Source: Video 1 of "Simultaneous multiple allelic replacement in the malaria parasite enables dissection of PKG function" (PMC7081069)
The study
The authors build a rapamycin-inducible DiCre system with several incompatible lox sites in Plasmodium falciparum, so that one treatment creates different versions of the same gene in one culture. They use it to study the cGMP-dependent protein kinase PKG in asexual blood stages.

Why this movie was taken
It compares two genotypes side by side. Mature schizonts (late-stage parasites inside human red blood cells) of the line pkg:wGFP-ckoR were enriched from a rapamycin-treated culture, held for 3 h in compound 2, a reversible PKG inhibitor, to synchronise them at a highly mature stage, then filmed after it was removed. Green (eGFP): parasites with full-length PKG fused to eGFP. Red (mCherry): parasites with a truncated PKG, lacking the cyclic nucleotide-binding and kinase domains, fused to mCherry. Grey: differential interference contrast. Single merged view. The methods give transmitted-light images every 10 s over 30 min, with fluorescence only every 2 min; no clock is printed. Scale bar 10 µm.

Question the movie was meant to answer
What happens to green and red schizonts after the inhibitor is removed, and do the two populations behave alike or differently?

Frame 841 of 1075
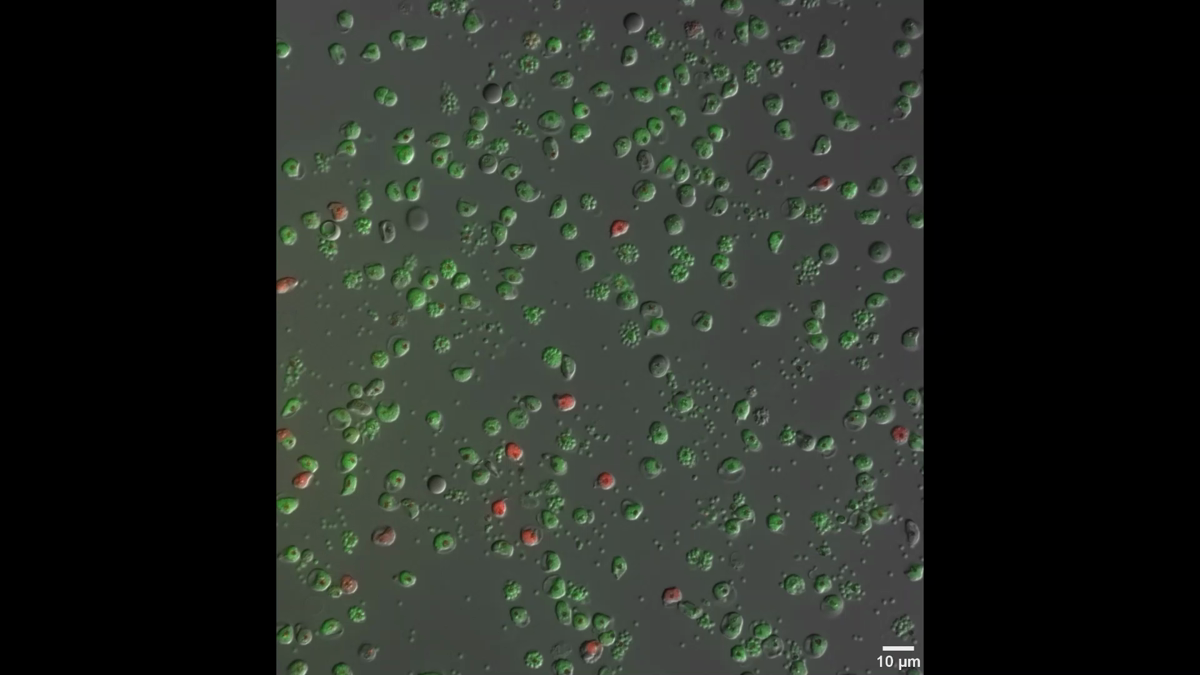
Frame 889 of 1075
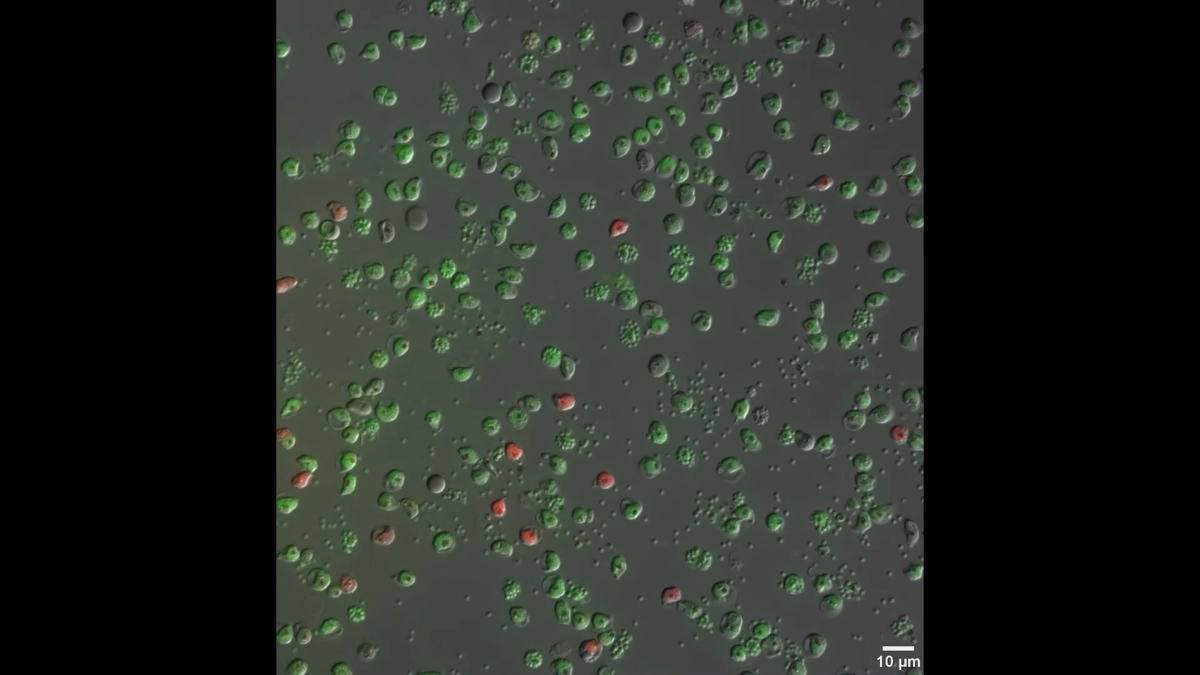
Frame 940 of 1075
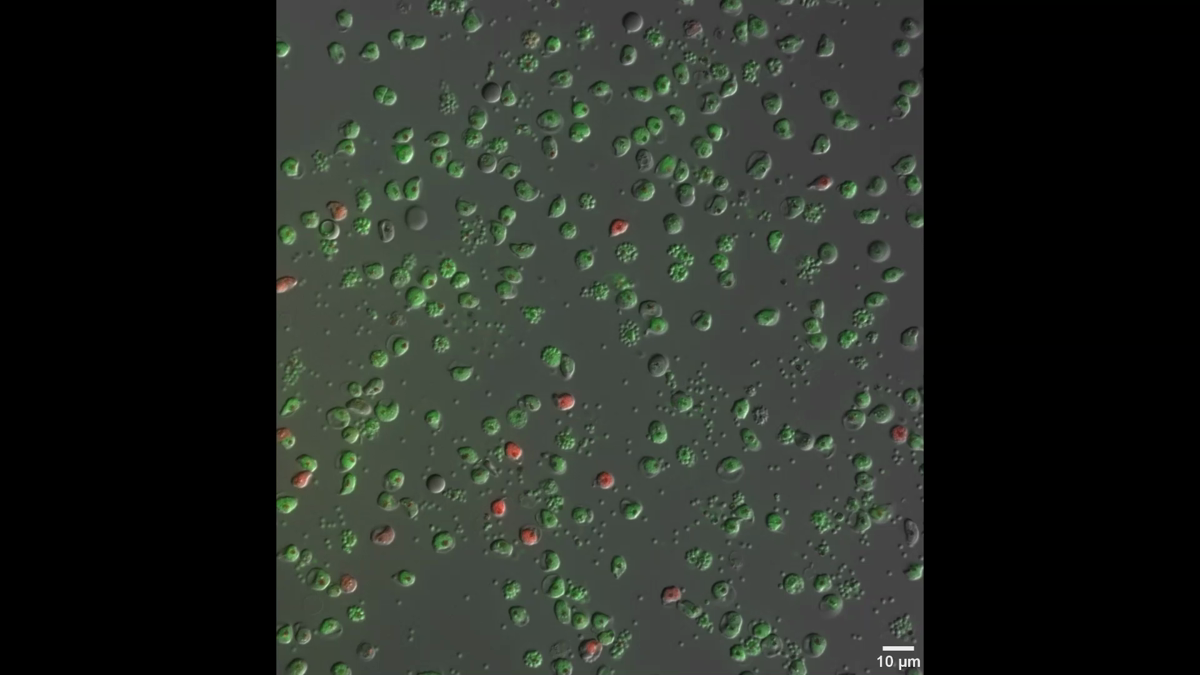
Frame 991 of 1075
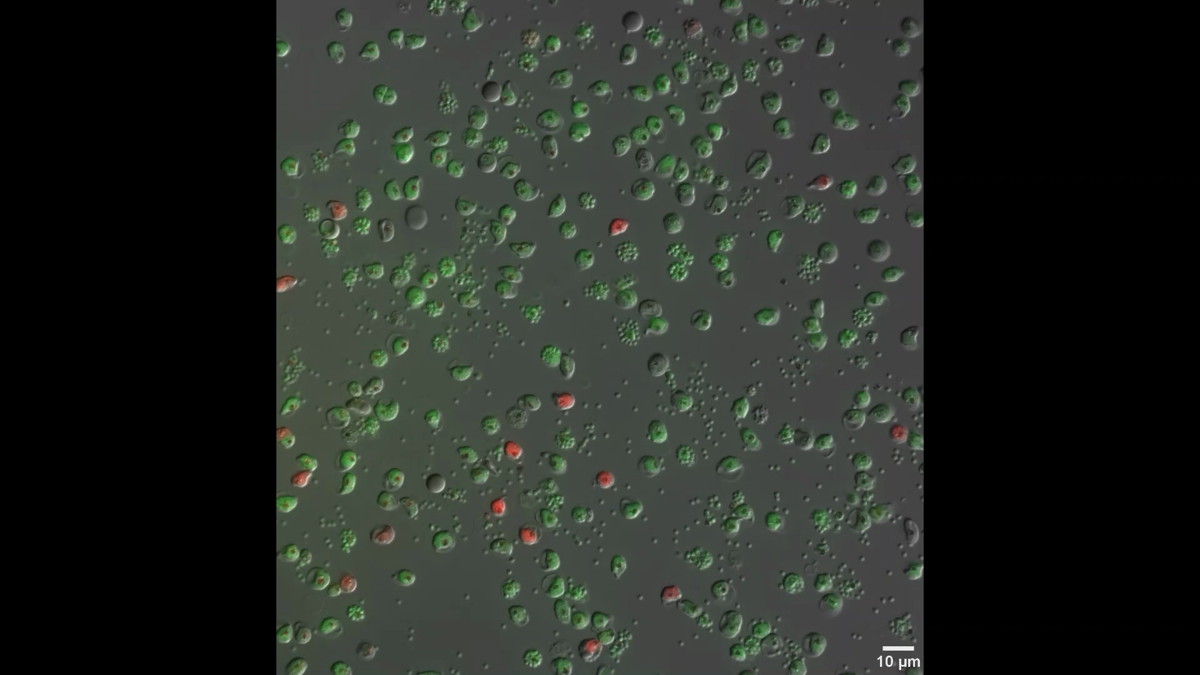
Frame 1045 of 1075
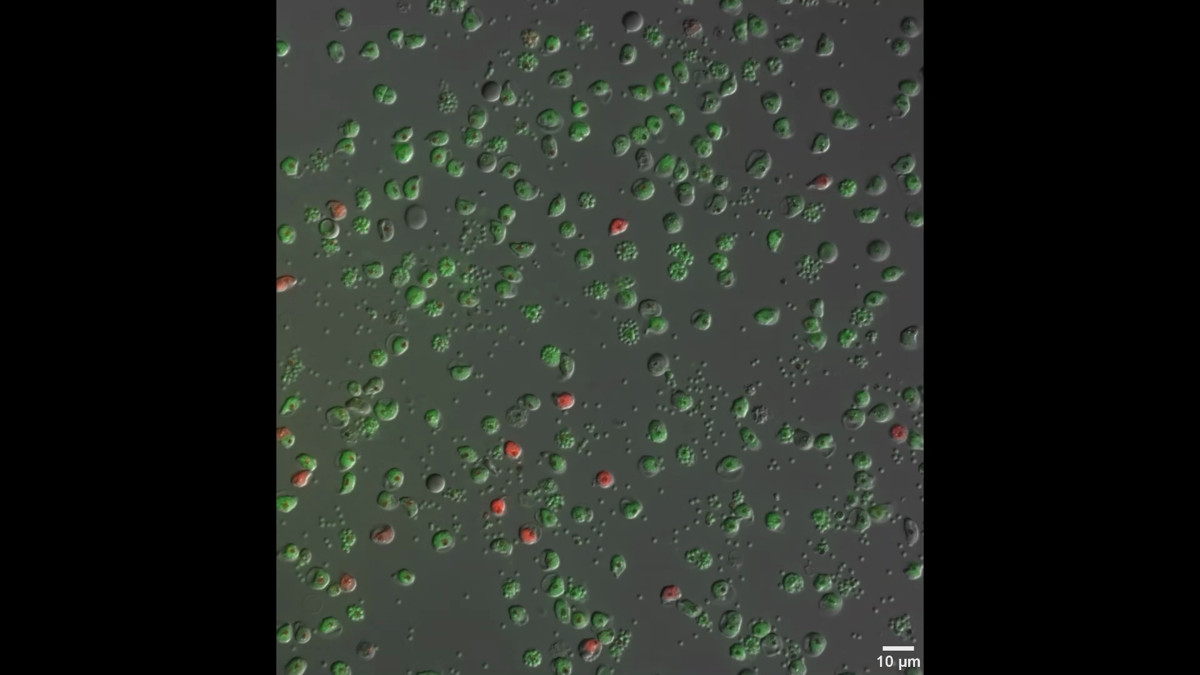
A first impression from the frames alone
A stalled eGFP petal cluster deteriorates and loses PKG-eGFP without releasing merozoites. This schizont holds clear petals until about frame 798. By frame 829 it is a rounder granular body, its eGFP is lower from the refresh near frame 838, and it is almost unlabelled from frame 991. No merozoites leave it. PKG-eGFP sits inside merozoites, so its loss suggests that the merozoites' own membranes failed, not just the vacuole or host membrane. eGFP falls over at least two fluorescence refreshes, which suggests progressive leakage or degradation rather than one rupture. If so, the gap between the two membrane steps may be a time-limited state in which stalled merozoites die, for example through exposure to their own discharged proteases or perforins. That cause is a guess.

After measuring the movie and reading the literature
One stalled parasite cluster breaks down in place
In 1 of 33 clusters of malaria parasites followed inside or around their host cells, the daughter parasites abruptly lost their outlines and then their green label without visibly getting out; a neighbouring cell that had never formed such a cluster did nearly the same.

The wider claim, that stalling kills merozoites, is not shown. It needs dye exclusion and z-stacks, which this file cannot give, and a higher rate of collapse in stalled clusters. The rate is 1 of 33 clusters against 1 of about 193 other non-dispersing cells, p = 0.27, with groups set by eye.

What is seen is one well-timed failure. Malaria merozoites leave the red cell in steps: the schizont rounds up, the vacuole breaks, the host membrane becomes leaky and then ruptures. This cell forms petals between frames 93 and 101 and keeps them until 805. In the next stored image (811) they are gone, and DIC texture keeps falling from 18.9 to about 11. All 32 comparator clusters kept at least 0.88 of their texture over the same interval; this one kept 0.61. The neighbour touching it stays sharp, so focus is a poor explanation.

The fluorescence story needs correcting. Green is refreshed only every 150 frames, so the overlay between is stale. At the 841 refresh total green was 0.84 of its earlier value, inside the comparator range. Core loss and rim gain, taken singly, were also inside it; their ratio moved further than in any of 32, on coarse colour data. At 991 green was 0.23. So there is some spreading, then loss; gradual and sudden loss cannot be told apart. The radius did not change measurably.

This order makes merozoite lysis in place the likeliest reading for this cell. That is inference; the cause is untested.

Against a special role for stalling, a nearby smooth cell, never petal-shaped, collapsed in place between 945 and 951 and had lost green at 991; my eGFP screen had missed it. Video 2 has a rounded cell that collapses without petals, and its egressing controls carry no label. Sporadic lysis of damaged cells covers all three cases, though the damage is unidentified.

The source paper does not discuss the event in the passages read. Fig 3E shows the same cell green, then pale, unmarked. Fig S2 and Fig 4 do not resolve it. The nearest paper opened describes clustered merozoites trapped by heparin; ionophore can kill immature schizonts within the host cell. What remains new is the timed sequence in one cell, useful mainly as a caution when scoring egress.

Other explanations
1. Sporadic lysis of damaged cells (light, handling, osmotic or serum-free stress), unrelated to stalling: ~60% as cause. For: the smooth cell in Video 1, a label-poor round cell in Video 1 (top left row) and a rounded cell in Video 2 also lyse. Against: no dose or illumination test; the damage is not identified.

2. Stalled-state toxicity from the parasite's own proteases or lytic proteins: ~15%. For: target lysed after ~94 images as petals. Against: 32 of 33 clusters did not; second cell had no petals; p = 0.27. PMC10325081 found two perforin-like proteins not essential for egress.

3. Late host-membrane poration or rupture letting out already damaged contents: ~20%. For: outline kept after 811, label persists at 841. Against: membranes cannot be told apart here.

4. Focus or drift: ~5%. Against: contacting neighbour stays sharp; eGFP stays at 0.23-0.25.

As to the mode of loss, gradual and sudden eGFP loss cannot be separated: there is one intermediate sample only.

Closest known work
Nearest: PMC5612957 (opened): heparin gives distorted infected cells with clustered merozoites mostly trapped in erythrocytes. Same: clusters that fail to leave. Different: drug-induced; no loss of a cytosolic label from them in the passages read.

PMC3564835 (opened): ionophore kills immature schizonts inside the host cell with vacuole swelling; flower stage averages 6.8 min in controls. Same: death in the host cell. Different: ionophore, immature cells, no collapse after petals.

PMC8167364 (opened): SERA6- or MSA180-null schizonts stop after PVM rupture and RBCM poration. Same: arrest between steps. Different: genetic; merozoite death not seen in passages read.

PMC10325081 (opened): LCAT-null merozoites clump. Different: clumps not reported to lyse in passages read.

PMC9747762 (opened): PfATP4 inhibitors cause Na+-dependent host-cell lysis. Different: drug.

PMC13183284, PMC11731718 (opened): no matching event in passages read.

Left as new: the timed order in one cell, petals, abrupt loss of refractility, then loss of a cytosolic label, without drug on the dish or a known defect.

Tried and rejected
Progressive eGFP leak over two refreshes: not supported; the first (841) is within comparator range in total green, though rim/core rises beyond all 32. Rounder, larger remnant: no measurable radius change. Stalling raises lysis: 1/33 against 1/193, p = 0.27. Focus, drift and bleaching do not account for it. Other in-place losses among the 22 dimmed objects: only the target by eye, but the screen missed the second cell. An unlabelled petal-like body near (770,417) in frame 1 does not visibly change, so it gives no timing. Video 2 texture screen: 12 hits, mostly drifting or dispersing merozoites, one in-place collapse without petals.

